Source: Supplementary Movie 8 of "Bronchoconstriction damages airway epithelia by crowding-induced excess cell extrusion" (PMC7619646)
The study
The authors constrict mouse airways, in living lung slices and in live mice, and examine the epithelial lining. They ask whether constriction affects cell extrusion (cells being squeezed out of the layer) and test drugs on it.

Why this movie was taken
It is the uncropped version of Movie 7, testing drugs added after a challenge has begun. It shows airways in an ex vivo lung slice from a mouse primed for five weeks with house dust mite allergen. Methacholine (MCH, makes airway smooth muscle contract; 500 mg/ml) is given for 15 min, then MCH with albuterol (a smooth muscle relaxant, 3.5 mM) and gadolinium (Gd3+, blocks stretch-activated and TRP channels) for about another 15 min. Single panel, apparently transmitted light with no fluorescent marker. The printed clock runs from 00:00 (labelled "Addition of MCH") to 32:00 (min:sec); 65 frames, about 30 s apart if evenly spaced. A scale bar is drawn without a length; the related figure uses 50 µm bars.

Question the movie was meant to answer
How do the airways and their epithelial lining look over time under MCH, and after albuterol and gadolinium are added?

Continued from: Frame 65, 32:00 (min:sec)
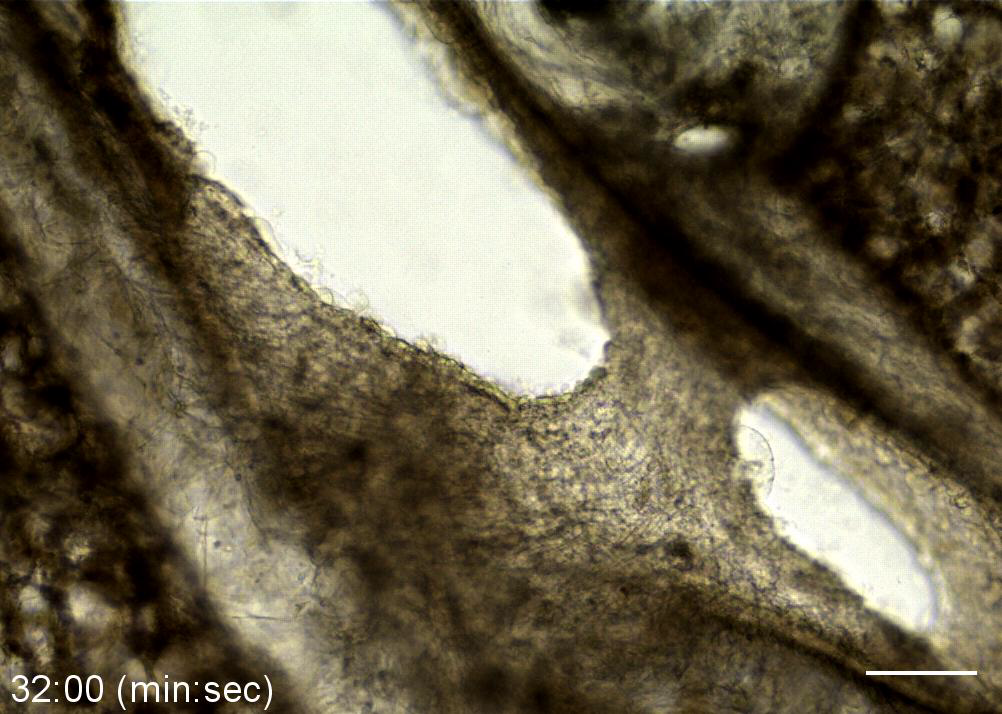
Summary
Methacholine should contract airway smooth muscle through muscarinic receptors and calcium, narrowing the lumen and crowding the epithelium inside it. Albuterol opposes that contraction through β2 receptors and cAMP, while gadolinium blocks stretch-activated channels such as Piezo1, which in other epithelia turns crowding into extrusion [PMC12571905]. Here visible narrowing never occurred: from 00:00 to 15:00 the larger lumen kept its width to within a few per cent, perhaps because of airway size, a stiff wall, alveolar tethers or cut muscle bands.

The epithelium was damaged all the same. From about 05:00 a strip of the larger lumen's saddle-side lining lifted off the wall, opening a slit about 4.5 µm deep by 15:00 (sizes assume a 50 µm bar), while clear bumps formed along the edges. After the hidden bath swap (15:30–16:30) the strip arched over a pocket nearly 7 µm deep and large clear domes stood out. With albuterol and gadolinium present, the pocket then shrank to little more than 4 µm by 32:00 and the domes drew in, mostly before 25:00. Changing focus may contribute. No cell could be followed leaving the layer.

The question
Under methacholine the airways stay open, but part of the lining peels from the wall and the edge becomes blebbed (07:00, 11:00, 15:00). After albuterol and gadolinium are added, the airways remain open, with the larger lumen only a few per cent wider; the lifted strip partly settles back and the domes shrink, leaving a small gap and persistent blebs (17:00, 25:00, 32:00).

This agrees with protection or partial reattachment of the lining, but does not prove it. The study's companion slice given albuterol without gadolinium also keeps its lumen open under methacholine, yet its lining is lifted much further after the swap and does not come back. That contrast favours gadolinium, although it is one slice against one. Here the swap is hidden, the drugs are combined, and much of the recovery undoes a jump that may come from the exchange. It cannot show reversal of constriction, and without a junction or nuclear marker extrusion cannot be scored.

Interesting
1. The lining peels without visible narrowing. Contraction may load the wall almost isometrically and shear or buckle the epithelium, or fluid may collect beneath it. I am confident of the lifting, because the strip moves about 5 µm relative to the cells below it by 13:00, but not of its cause. Labelled epithelium, basement membrane and muscle, with and without a muscarinic blocker, would test this.

2. The smaller lumen carries a thin arc about 30 µm across, faintly visible by 18:00 and unchanged in size to 32:00. Its persistence is clear; its identity is not. It could be fused blebs, or trapped fluid or mucus. Another clear dome swelled there between 02:00 and 06:00. Confocal stacks with membrane, E-cadherin and mucin labels would distinguish these.

3. The saddle between the lumens is about a tenth wider at 11:00 than at 00:00 and stays 8–11% wider. Muscle pulling around the branch, tissue swelling or tilt could explain it; landmarks on either side separate by only about 4%, so part may be edge focus. My confidence is low. Three-dimensional tracking of labelled muscle and matrix would test it.

